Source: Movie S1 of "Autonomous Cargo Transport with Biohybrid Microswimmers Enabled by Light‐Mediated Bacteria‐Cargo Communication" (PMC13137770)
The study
The authors engineer E. coli carrying a mercury reporter (merR-lux) designed to make bioluminescence when Hg2+ is present, and combine them with small lipid vesicles bearing the blue-light-responsive protein BcLOV4 (BcSUVs). They test whether light made by the bacteria can control how the vesicles associate with them.

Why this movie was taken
It belongs to a set of three comparing bacteria never given Hg2+, bacteria kept in 1 µM Hg2+, and bacteria pretreated with 1 µM Hg2+ for 3 h and then moved to Hg2+-free buffer. Which condition this file shows is not labelled and is unsure. E. coli MG1655 (VS202) merR-lux cells also express mCherry (shown green); the vesicle membranes carry the dye DiD (shown red). The bacteria were left to settle in a chamber before vesicles were added. Single-panel confocal view, 63× water objective, one image every 5 min; printed clock 00h00m to 08h00m. Scale bar 10 µm.

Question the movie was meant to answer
Does the vesicle signal on the bacterial surfaces change over time under this mercury condition, and if so, when and how?

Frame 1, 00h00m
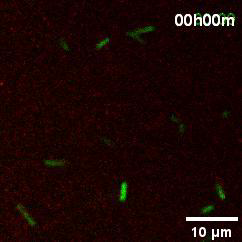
The system pairs light-producing bacteria with vesicle cargo that responds to light. In each *E. coli*, MerR controls the lux genes: when Hg2+ binds MerR, it switches from holding the promoter off to driving transcription. Luciferase then emits blue-green light by oxidising reduced flavin and a fatty aldehyde, so the glow needs oxygen and an energised cell. BcLOV4 on the small vesicles has a flavin-binding LOV domain. In other work, blue light exposes a membrane-binding region in this protein that favours anionic lipids, and the protein relaxes in the dark with a half-time near 20 s (PMC10793642), so it should need continuing light to stay active. The experiment asks whether a bacterium's own light can make vesicles gather on its surface and whether they stay.

At the start, about a dozen mostly separate rods lie in the chamber, some 2–5 µm long. Their mCherry marks cell bodies, not lux activity, and the dimmer cells may lie partly out of focus or express less of it. DiD is weak and spread through the medium, as expected for vesicles too small to resolve individually. A few cells seem to carry faint DiD at an end or along one side, but this is barely above background, and none has a continuous vesicle coat. Most vesicles therefore appear unbound, a baseline that does not yet reveal the mercury condition.

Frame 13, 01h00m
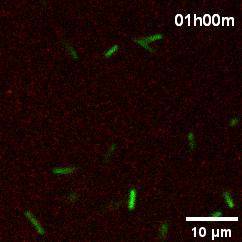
The settled bacteria gather no vesicles through the first hour, but two free cells pass with some vesicle lipid on them. At 00h05m a bright rod at the right edge carries DiD towards one end, and at 00h15m an elongated cell on the right has DiD along its brighter part; each is gone by the next frame. A few suspended cells may already hold lipid, from the mixing step or through damage, and two single frames cannot show that bacterial light caused it. DiD otherwise stays diffuse in the medium, no attached rod gains a continuous rim, and the faint end signals noted earlier do not strengthen. Either the attached bacteria are not making enough blue light to switch BcLOV4, or the activated protein is not yet holding vesicles on their surfaces. Uninduced cells would behave this way, but so could mercury-exposed cells still building up luciferase, so the condition remains open.

The brightest rods hardly change length and move only with the whole field, so they are probably stuck to the chamber floor and growing very slowly if at all, perhaps because the buffer lacks nutrients. Some dimmer cells are held more loosely: one near the centre pivots, one of a neighbouring pair leaves the focal plane by 35 min, and another appears near the lower edge. Brownian motion or weak swimming could explain this.

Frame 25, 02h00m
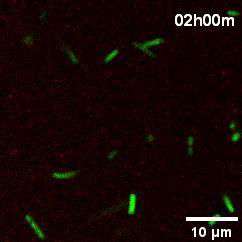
The attached bacteria still hold no vesicles at two hours, but the first large lipid-rich body passes through the focal plane. At 01h55m it lies near the upper left, almost 4 µm across, filled with DiD and with a weaker mCherry-channel signal; it is absent five minutes earlier and later. It is probably a suspended vesicle clump that drifted in ready-made, because no smaller cluster grows there first. The attached rods nearby stay bare, so it does not show binding driven by bacterial light.

No rod gains a lasting DiD rim, and the diffuse vesicle signal stays weak, perhaps slightly weaker than before. Even cells that stay in place throughout collect no coat, so brief contact time alone does not explain the lack of binding. Bacteria carrying luciferase from a mercury pretreatment could have lit the vesicles from the start, so the continued absence counts weakly against that condition. It still fits uninduced cells or a slow build-up of lux enzymes.

Free bacteria keep exchanging with the settled population. One bright rod lies in the central right area at 01h50m and is gone five minutes later. A newcomer in the upper right corner stays from 01h10m and turns nearly horizontal, probably held at one point. The fixed rods show no clear growth; the centre-right rod's two-lobed mCherry could mark a stalled division, but it does not separate.

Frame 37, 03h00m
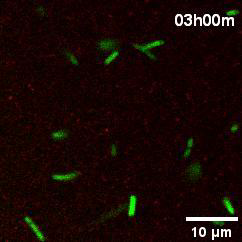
The vesicles still do not gather on the bacteria at three hours. Attached rods that have shared the medium with them throughout gain no DiD rim, and the few DiD specks, perhaps small vesicle clumps, are scattered in the medium rather than on cells. The faint DiD tint on the dim upper-left rod is no stronger than background flicker. In other merR-lux reporters, growing cells usually glow within an hour or two of Hg2+ exposure, so continued absence favours uninduced bacteria. Starved cells could make luciferase more slowly, and light too weak to switch BcLOV4 would look the same.

Loose cells still come and go: one lies beside the lower-right rod at 02h40m and is gone by 02h50m, and by 03h00m blurred newcomers sit above or below the focal plane. The small central cell keeps pivoting on what is probably a single attachment. The centre-right rod now tilts with a slight kink between its lobes, which fits two daughters still joined at a septum, though they do not separate.

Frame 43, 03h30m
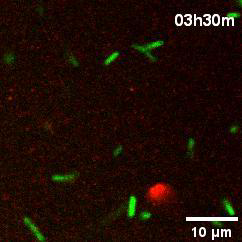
The vesicles still do not coat the bacteria, but a second large DiD-rich body, after the one at 01h55m, now enters the field. It is absent at 03h25m and by 03h30m sits about 2 µm from the bright lower rod, 4–5 µm across, filled rather than ring-like, and without visible mCherry. It probably assembled elsewhere, as clumped or fused vesicles or a multilamellar lipid particle, and drifted or sank in: small vesicles gathering here would probably have shown a growing cluster first. BcLOV4 activation could promote clumping, since beads carrying this protein aggregate in blue light and disperse again without it (PMC10793642), but so could spontaneous aggregation. Since neighbouring rods gain no DiD rim, its arrival is not evidence of light-driven binding to bacteria. A small body of just over 1 µm, weak in both channels, also passes at the left edge at 03h10m.

Free cells keep turning over: two rods seen at 03h15m, one on the right and one just above the bright lower rod, are gone five minutes later, and a short cell now lies beside the bright lower rod. The small central cell keeps swivelling in place. The lower lobe of the two-lobed rod dims and partly recovers before dimming again, probably tipping out of focus on its attachment rather than separating.

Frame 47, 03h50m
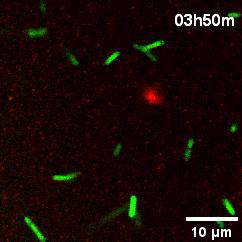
The large DiD-rich body does not bind the bacteria it passes. It is gone within five minutes of appearing, and the bright lower rod about 2 µm away keeps no DiD rim, so the body was suspended, not settled or captured. At 03h50m a similar, somewhat smaller body lies near the middle of the field, about 18 µm from the first position. Diffusion alone could carry a particle this size that far in 20 minutes, so it could be the same one cut at a different height, or a second aggregate. Either way, lipid clumps now exist in the medium, but nothing ties them to bacterial light. The scattered DiD specks at 03h45m also sit off the cells.

The bacteria themselves show no clear growth. The two-lobed rod's lower half returns to focus with a dim gap at mid-cell, consistent with a septum, yet the halves remain together. The small central cell swings nearly horizontal and back, still held at one spot, while a free rod appears at upper left.

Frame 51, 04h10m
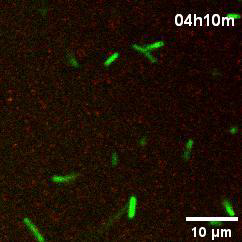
The first strong overlap of DiD and bacterial mCherry appears on a body passing through, while the settled bacteria still gain no coat. At 04h05m a two-part object about 4 µm across, bright in both signals, lies near the upper edge; it is absent five minutes earlier and later. Its lobes fit two rods side by side, so it is probably a small cell clump carrying vesicle lipid, and it must have joined elsewhere. BcLOV4 binding could have made it, but so could cells sticking to a lipid aggregate, dying cells taking up DiD, or debris fluorescing in both channels. A small free cell at 04h00m also carries some DiD, only briefly in view.

The settled rods shared the same medium and show no rim by 04h10m, which argues against a general light-driven switch. The large DiD body leaves by 03h55m, and a fainter one passes low in the field at 04h00m. Loose cells keep turning over, without clear growth among attached ones.

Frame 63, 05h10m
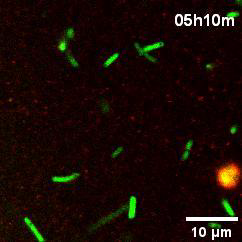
The settled bacteria still recruit no vesicles, but a large lipid-rich body carrying signal in both channels joins the suspended material. It is absent at 05h05m; at 05h10m it lies about 2 µm from the tip of the lower-right rod, round, about 5 µm across, with mCherry-channel signal in its core and DiD reaching further out. It probably formed elsewhere and drifted in. It could be an aggregate that trapped bacteria or mCherry from lysed cells, but no rods resolve inside, and very bright DiD leaking between channels could look the same. The nearby rod gains no rim. Tiny DiD specks in the medium have also become several times more numerous than in the first two hours, which suggests slow vesicle clumping in suspension, away from the bacteria.

Two loose cells now lie beside the dim upper-left rod, one with slight DiD overlap, too brief to count as stable binding. The long, faint cell beside the bright lower rod reaches 8–9 µm, probably a filamentous cell or chain; it looks clearer as focus improves, so growth is not shown. The dim cell at the left end of the upper-middle group starts to swing from about 04h35m, loosely attached. The small central cell still pivots, and the two-lobed rod stays joined. Five hours without coating favours uninduced bacteria, without proving it.

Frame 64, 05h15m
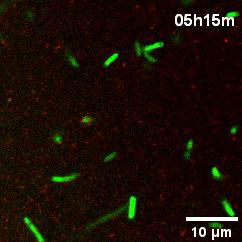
The large lipid-rich body does not stay with the bacteria: it is gone within five minutes, and the lower-right rod about 2 µm from it gains no DiD rim. A short, bright rod now lies where the body's edge had been. It could have been shed from the body, but an unrelated free cell settling there is as likely, since it carries almost no DiD.

The two loose cells beside the dim upper-left rod have also left. Two small mCherry bodies, each with a patchy DiD fringe, now lie in the left-centre of the field, and may be the same cells or new arrivals. Vesicle lipid may be sticking to a few suspended cells, perhaps damaged ones, although movement between channel scans could also offset the signals.

The small central cell shifts to the other side of its near end, supporting a single-point tether. The settled rods remain uncoated.

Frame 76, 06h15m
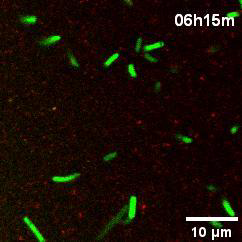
The settled bacteria still gather no vesicles after six hours, while passing cells and clumps again carry lipid. At 05h55m an elongated body about 6 µm long lies at the upper edge, dimly mCherry-positive with two DiD patches along it, probably a cell or short chain with lipid stuck locally; it is absent five minutes earlier and later. In the same frame a compact DiD clump almost 2 µm across lies between the lower-left rod and a short free rod without touching either. A body bright in both channels at left-centre at 05h35m is equally brief, and a small DiD clump near the bright lower rod at 06h15m does not touch it. The attached rods keep bare outlines. Prolonged absence fits weak or absent lux output, without identifying the mercury condition.

The centre-right rod shrinks to a round spot by 05h45m, lies nearly horizontal at 05h55m, rounds again, then tilts out. It is probably tethered near one pole and standing on end at times, so its earlier two-lobed look may have reflected tilt rather than a stalled septum. The long faint cell also swings about its end beside the bright rod.

The short rod seen at 05h15m is gone by 05h20m; another near the same place at 05h25m may be a different cell. Several new free rods arrive by 06h15m, none visibly coated.

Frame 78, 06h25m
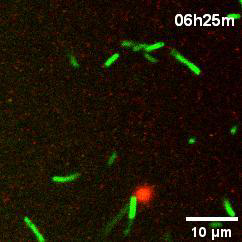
Vesicle lipid comes closer to the attached bacteria than before, but only in passing. At 06h20m the lower-right rod carries DiD over much of its visible length, the strongest signal yet on a settled cell; by 06h25m it is bare again. Five minutes is too short for a lasting coat, so this may be a lipid clump drifting over or briefly touching the rod.

A lipid-rich body then touches, or nearly touches, the bright lower rod. It is absent at 06h20m; five minutes later it lies against that rod's upper pole, round, filled and 4–5 µm across, with strong DiD and some mCherry-channel signal that could be bleed-through. It probably drifted in ready-made: the small DiD clump near this rod at 06h15m had gone by 06h20m, so no growing cluster links the two. The rod's sides carry no DiD, and the contact could be overlap at different heights, so one frame cannot show adhesion. No other settled cell gains a rim.

The centre-right rod swings upright and then shrinks to a spot, supporting a tether near one pole. Several free rods leave, while a 7 µm rod arrives, too long to be growth in five minutes.

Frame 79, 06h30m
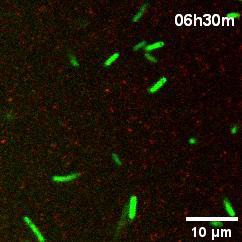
The contact between the lipid-rich body and the attached bacterium does not last. The body is gone by 06h30m, and the bright lower rod it touched sits in the same place with a bare pole and no DiD patch. Any adhesion was therefore too weak to hold the body for five minutes, or the two only overlapped at different heights. Sustained BcLOV4 binding should have kept the body there or left some lipid behind, so this was probably a chance encounter. No other settled rod gains a rim, which still fits weak or absent lux output without identifying the mercury condition.

The long faint cell swings closer to the bright rod, turning about its upper end, and the small central cell flips its tilt, so both remain loosely tethered. The 7 µm rod has left, and a bright rod about 4 µm long appears several micrometres away. The shorter rod is probably a new arrival, since nothing shows the long one dividing. Neither it nor the dimmer newcomer near the upper edge carries a coat.

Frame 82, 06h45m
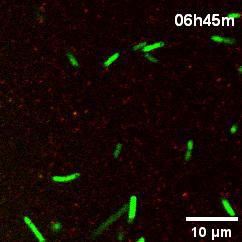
The bacteria still recruit no vesicles, and what changes is how the loosely held cells move. Attached rods keep bare sides at 06h45m. A bright DiD body at the right edge at 06h35m is gone five minutes later, and a 1–2 µm DiD clump at 06h45m lies several micrometres from the lower-right rod. That rod has only a faint DiD speck near its upper pole, no stronger than earlier passing signals. The diffuse background falls in both channels at 06h45m, so it probably reflects focus or detection rather than vesicles moving onto cells.

The long faint cell swings outward from the bright rod, still pivoting near its upper end and now showing about 8 µm of its length. The centre-right rod alternates between spot and rod, then lies with two lobes and a dim gap, so tilt alone may not explain its shape and a septum remains possible. The bright newcomer at 06h30m leaves within five minutes, so it never attached firmly, and another uncoated rod appears at upper right.

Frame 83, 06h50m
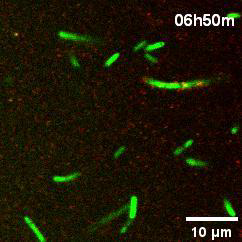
A long bacterial body carrying patches of vesicle lipid enters the field, the clearest DiD association with a recognisable bacterial shape so far. It is absent at 06h45m; at 06h50m it spans about 13 µm, curved, with a bright mCherry segment joined to a dimmer one at a narrow break. It is probably a chain of unseparated cells or a filament. DiD sits at the far tip of the bright segment, near the break and along the dimmer half, leaving most of the bright segment bare. BcLOV4 could bind this way, but such patches also fit lipid sticking to a damaged or dying portion. The lipid was probably picked up elsewhere, and settled neighbours remain uncoated, so a general light-driven switch is still unsupported.

The centre-right rod turns diagonally while keeping two lobes and a clear gap, strengthening the case for a septum. Other free rods arrive, including a tilted one at upper left, without visible coats. The diffuse background recovers in both channels, supporting a focus or detection change at 06h45m.

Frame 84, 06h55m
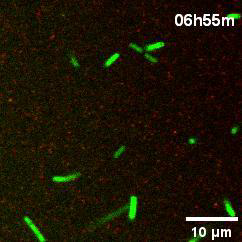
The lipid-patched chain or filament was only passing through. It is gone by 06h55m, leaving no DiD-bearing fragment in view, so its patches show neither how long vesicles stay on a cell nor any transfer to the settled bacteria. Those neighbours keep bare outlines, and DiD in the medium remains diffuse with scattered specks. This still fits bacteria making too little blue light to switch BcLOV4, without identifying the mercury condition.

The centre-right rod shrinks again from two lobes over nearly 5 µm to one spot where its upper lobe lay. Its tether is therefore probably near that pole, with the other half swung out of focus. Division could also have released the lower lobe, but both lobes have returned after such shrinkage before. The dim cell beside the bright upper-middle rod reverses its tilt, probably on a loose attachment, though replacement is possible. Several free rods leave, including the tilted one at upper left, and another enters at the lower edge, uncoated.

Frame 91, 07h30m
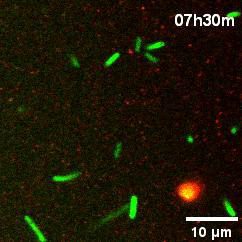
The settled bacteria still recruit no vesicles at seven and a half hours, while another lipid-rich body reaches the focal plane. It is absent at 07h25m; five minutes later it lies about 4 µm from the lower-right rod, round and 4–5 µm across, with mCherry-channel signal in its core and DiD reaching further out. It resembles the 05h10m body, so it may be the same aggregate recirculating or another of its kind. Its sudden arrival fits drift rather than assembly here, and neither trapped bacteria nor dye bleed-through can be excluded. Neighbouring rods keep bare sides, so lipid clumping continues without light-driven coating of cells.

The centre-right rod's second lobe returns at 07h00m and again at 07h25m, shrinking to a spot in between, so the shrinkage at 06h55m was tilt, not division. The dim cell beside the upper-middle rod swings almost upright, confirming a loose attachment; the DiD speck near its lower end at 07h30m does not establish binding. Several free rods visible at 07h00m leave within minutes.

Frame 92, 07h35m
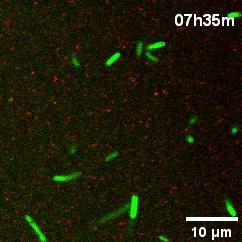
The lipid-rich body again fails to stay near the bacteria. It is gone by 07h35m, within five minutes of appearing, and the lower-right rod about 4 µm from it and the bright lower rod still have bare sides. Its rapid loss supports a suspended aggregate drifting through the focal plane, and it leaves no cluster of DiD-bearing fragments behind. The DiD speck near the upright cell beside the upper-middle rod has also gone, so it was not stable binding. Vesicle recruitment remains absent, as expected if lux output is too weak to switch BcLOV4.

The small central cell swings from nearly upright to diagonal, still on its tether. The centre-right rod stays a single spot, and a dim body now lies almost 4 µm above it. This is probably a free cell, because the rod's second lobe usually returned below, though a swing to the other side is possible. Other uncoated cells appear at left-centre and the lower edge.

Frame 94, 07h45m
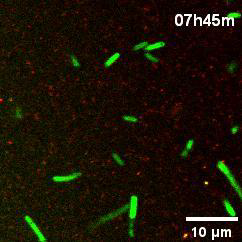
The settled bacteria still recruit no vesicles by 07h45m, although small amounts of DiD again appear on suspended material. A long cell, with about 8 µm visible, arrives near the lower-right rod between 07h40m and 07h45m, too quickly to be growth. It has a small DiD speck at its upper pole but bare sides, so this could be a stuck lipid clump or a chance overlap, not a coat. A dim cell near the lower edge at 07h40m also carries some DiD and leaves within five minutes. Two compact specks bright in both channels, probably aggregates or debris, lie away from the bacteria.

The centre-right rod's second lobe returns below its fixed lobe, while the dim body above has gone, supporting that body as a free cell. The central cell and the dim cell beside the upper-middle rod both reverse their tilt, still tethered. A faint body below the bright lower rod becomes clearer, probably another cell tipping into focus, since the bright rod does not lengthen.

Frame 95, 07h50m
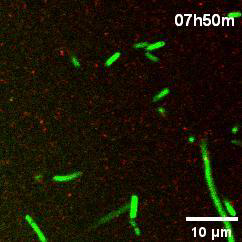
The settled bacteria still recruit no vesicles, while a very long cell crosses the lower right of the field. About 20 µm of it is visible, running past the lower-right rod and out of the lower edge. That is far too much to have grown in five minutes, so it is probably a filament or unseparated chain, as when division fails but elongation continues. It may be the long cell from 07h45m, whose 8 µm was cut off by the field edge and so not its full length. DiD forms one small patch about 3 µm from its upper tip, leaving most of its surface bare; this fits a locally stuck lipid clump better than a light-driven coat. The DiD speck beside the lower-right rod is equally small.

The small central cell is missing from its usual spot, so it has detached or tipped out of focus. The centre-right rod shrinks to a spot again. Two free cells appear above centre, the smaller with slight DiD overlap.

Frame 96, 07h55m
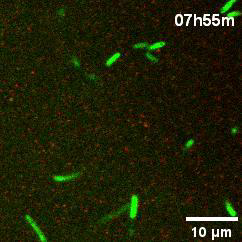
The very long cell never attached: it has left the field by 07h55m, and the lower-right rod it ran past keeps its position. Its small DiD patch went with it, leaving no visible lipid-coated fragment, so vesicle lipid again travels on suspended material without transferring to settled bacteria. The attached rods still have bare sides. The faint DiD tint at the lower-right rod's upper pole is no stronger than earlier flicker, and the speck beside that rod is gone. Nearly eight hours without a coat fits weak or absent lux output, most simply uninduced bacteria, but does not prove it.

The centre-right rod tips from a spot into a short diagonal body with a dim tail, still tethered. The small central cell remains missing, making detachment more likely than a brief tilt. The cell below the bright lower rod fades, probably tipping out of focus. Both free cells above centre have left, and an uncoated rod has arrived at the upper right.

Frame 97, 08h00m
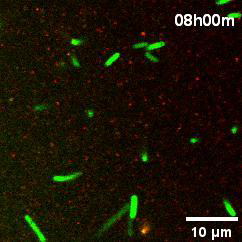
The settled bacteria finish eight hours without gathering vesicles: their sides are still bare, although DiD specks now stand out singly all over the medium. These specks have become steadily commoner since about the third hour, so they are probably small vesicle clumps building up in suspension, and the sharpness of this frame makes them only a little clearer. They show no preference for the rods. A compact body about 2 µm across, bright in both channels, has arrived with its centre about 3 µm from the lower end of the bright lower rod, probably another drifting aggregate. Lasting absence most simply fits uninduced bacteria, but lux output and BcLOV4 activity were not measured here, so weak light or inactive vesicles would look the same.

A small cell is visible near the centre, but it lies about 6 µm from the spot where the tethered cell used to pivot. It is therefore probably a different free cell, and the tethered one has most likely detached. The centre-right rod swings nearly horizontal, and the cells beside and below the bright lower rod become clearer. Several free cells arrive uncoated.

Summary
In this system, Hg2+ should make MerR switch on lux, and the resulting blue light should switch BcLOV4 so that vesicles gather on the bacterium. No lasting gathering appears here. At 00h00m DiD is diffuse and the rods are bare, and attached rods never gain a lasting rim through 08h00m. The attached rods roughly double in displayed mCherry signal, and two that can be measured well lengthen slowly, from about 2.9 to 3.2 µm and from 5.2 to 6.0 µm. Focus or brighter ends could add to this, so slow growth is likely but not certain; none visibly divides. Some cells swivel on single tethers while free cells come and go; the small central cell has probably detached by 07h50m.

Lipid-rich bodies, probably aggregates, drift past from 01h55m. The lower-right rod carries DiD at 06h20m only, and the body touching the bright lower rod at 06h25m is gone by 06h30m, leaving no lipid. Cells with some DiD pass at 00h05m and 00h15m, and elongated ones with DiD patches at 05h55m, 06h50m and 07h50m. From about the third hour, DiD specks in the medium rise steadily.

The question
The vesicle signal on settled bacteria shows no sustained change at any time. DiD close to their sides stays at background level throughout, apart from brief contacts such as those at 06h20m and 06h25m. The movie therefore answers the question clearly for visible, lasting coating of this small group of cells. In both companion movies of the set, DiD clearly marks bacteria within minutes of the start. In one this mostly fades by about 03h30m; in the other it continues for hours and weakens late. This file is the only one of the three without coating, so it is most simply the never-induced control. Display settings may differ between movies, the condition is unlabelled, and light output was not measured, so that assignment is an inference. Thin coats or contacts shorter than five minutes could be missed.

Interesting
1. DiD specks in the medium rise from about 2 to more than 30 per frame between the first two hours and the last, and lipid bodies of 4–5 µm appear, some with mCherry-channel signal in their cores (05h10m, 07h30m). Vesicles may clump slowly without bacterial light. The signal in the cores could be trapped cells, released mCherry, bleed-through, or the BcLOV4 itself if it carries mCherry, as in related work (PMC10793642). That they are aggregates is moderately sure; their contents are unsure. Test with vesicles alone, vesicles without BcLOV4, single-dye controls and a dead-cell stain.

2. Several cells pivot about one end, such as the centre-right rod and, until about 07h45m, the small central cell. This suggests attachment near one pole, perhaps through fimbriae or a stuck flagellum. Tethering is fairly sure; the mechanism is a guess. Test with faster imaging and fimbrial or flagellar mutants.

3. Long cells or chains (about 6 µm at 05h55m, 13 µm at 06h50m, 20 µm at 07h50m) carry DiD only in patches. Failed division or damage may make parts of their envelope sticky to lipid. This is tentative, with three brief sightings. Test with membrane, septum and viability stains, and with vesicles lacking BcLOV4.

